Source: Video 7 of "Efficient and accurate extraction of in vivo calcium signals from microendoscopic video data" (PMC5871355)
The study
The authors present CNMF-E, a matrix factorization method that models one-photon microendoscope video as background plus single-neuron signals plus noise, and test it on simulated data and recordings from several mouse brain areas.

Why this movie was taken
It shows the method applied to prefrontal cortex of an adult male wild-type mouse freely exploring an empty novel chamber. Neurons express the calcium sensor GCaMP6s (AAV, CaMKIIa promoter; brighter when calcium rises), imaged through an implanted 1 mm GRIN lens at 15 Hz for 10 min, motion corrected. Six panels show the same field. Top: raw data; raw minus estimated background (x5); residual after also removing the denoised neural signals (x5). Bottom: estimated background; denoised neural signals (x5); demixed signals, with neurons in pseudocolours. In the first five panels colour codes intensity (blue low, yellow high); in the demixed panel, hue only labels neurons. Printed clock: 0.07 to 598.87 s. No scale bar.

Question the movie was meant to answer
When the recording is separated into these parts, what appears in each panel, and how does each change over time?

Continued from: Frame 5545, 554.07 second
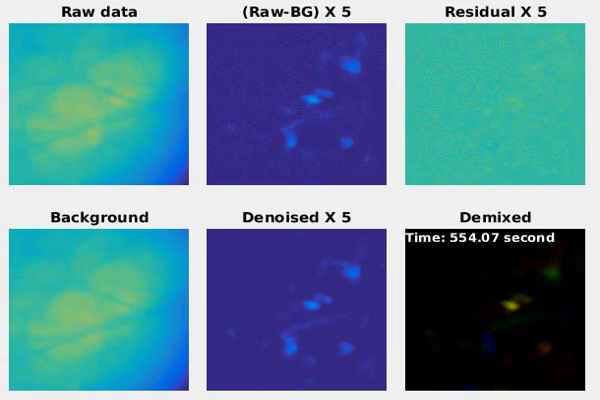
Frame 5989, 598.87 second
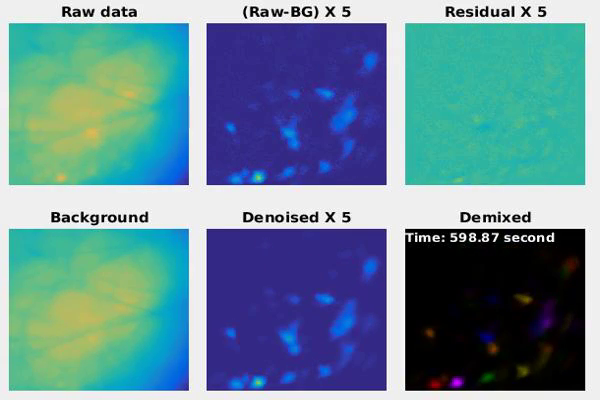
The recording ends as it ran throughout: small ensembles replace one another over a glow that only partly follows them. Activity is weakest near 556–558 s. At 560.87 s the central neuron that led at 216.87 and 472.07 s fires again, and at 568.87 s, with a higher glow, a chain of separately labelled somata is active from the centre toward the margin. By 576.87 s both have dropped, consistent with calcium clearance. An elongated component remains weakly active; it carries the same label at 562.07 s and appears in the background-subtracted data, so it is probably a real neurite.

The glow then rebuilds while the leading cells change. A central neuron and a compact group lead at 584.07 s, and a field-edge neuron far outshines the rest at 590.87 s, probably after a burst. At 594.87 s the compact central neuron that burst at 526.07 s leads once more under the same label. By 598.87 s both have dimmed, and differently labelled edge cells are active with a dozen or so scattered somata. The brightest stands out in the raw data but not in the background. The residual stays mostly flat, with small patches near the centre and edge, so the fit is good but imperfect.

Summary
Prefrontal neurons, probably mostly excitatory, brighten when spiking lets in calcium that binds GCaMP6s. Out-of-focus cells and neuropil probably supply most of the glow shared across the field. Over ten minutes, activity passed among small, changing groups of neurons, with many cells recurring in new combinations.

The recording opened sparsely, then many cells became active near 3–10 s. Wider recruitments recurred near 28, 36, 160, 176, 203–208, 226, 278, 287, 333, 354, 368 and 405 s, each with a different mix of neurons. Individual transients usually faded within seconds, consistent with calcium clearing. One compact central neuron burst repeatedly under the same label, including at 26.87, 88.87, 118.87, 168.07, 332.87, 440.87 and 526.07 s. Behaviour is not shown, so none of this can be tied to it.

The three largest glow rises came at 2.07, 200.87 and 400.87 s, and each then decayed over seconds. At 200 and 400 s the active pattern also changed abruptly just before the rise. This spacing suggests joined recording segments, or a scheduled event, more than spontaneous brain states.

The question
The raw data combine bright somata with a broad, fluctuating glow. The background keeps the glow and vessel-like lines, steps up three times 200 s apart, and otherwise drifts slowly down by about a tenth of its displayed level. Background subtraction reveals soma-sized transients and a few processes; the denoised panel reproduces them closely with less noise. The demixed panel separates touching sources, whose membership changes throughout (28.07, 176.07, 368.07 s). The residual is mostly flat (0.07, 368.07 s) but gains patches or streaks around some active cells and at the glow steps (28.07, 182.07, 200.07 s).

The movie answers this clearly at a descriptive level. It only partly shows that separation is correct, since no independent recording verifies cell identities.

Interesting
1. *The largest glow steps keep a 200 s schedule.* Each is strongest where the field is already bright, and at 200.87 s hardly any in-focus cell is strong. The timing is secure; the cause is not. Restarted illumination, brief bleaching or a response to a scheduled cue are candidates. Acquisition logs, and a calcium-insensitive reference fluorophore, would decide.

2. *Glow and focal firing are only loosely linked.* Outside the steps, total cell signal and glow rise together moderately (correlation about 0.66), yet about two dozen cells are active over an ordinary glow at 332.87 s, and few are strong under a higher glow at 170.87 s. Glow may carry neuropil or deeper-layer input; in striatal cholinergic neurons the neuropil signal reflects collective spiking and leads the somata (PMC6338468). Focus, blood flow or model allocation could contribute. Two-photon imaging of somata and neuropil would test this.

3. *One neuron bursts again and again with changing partners.* The cells active with it are hardly more alike from burst to burst than at random times. It may be intrinsically burst-prone or respond to something the mouse keeps meeting. Recurrence is likely, its meaning a guess. Tracked behaviour would test it.

4. *Some thin components may be neurites.* One long component carries its own label at 12.07, 402.87 and 562.07 s. The extension beside a central neuron at 216.87 s changes label along its length, so its parent is uncertain. Sparse labelling with two-photon imaging could trace each to its soma.

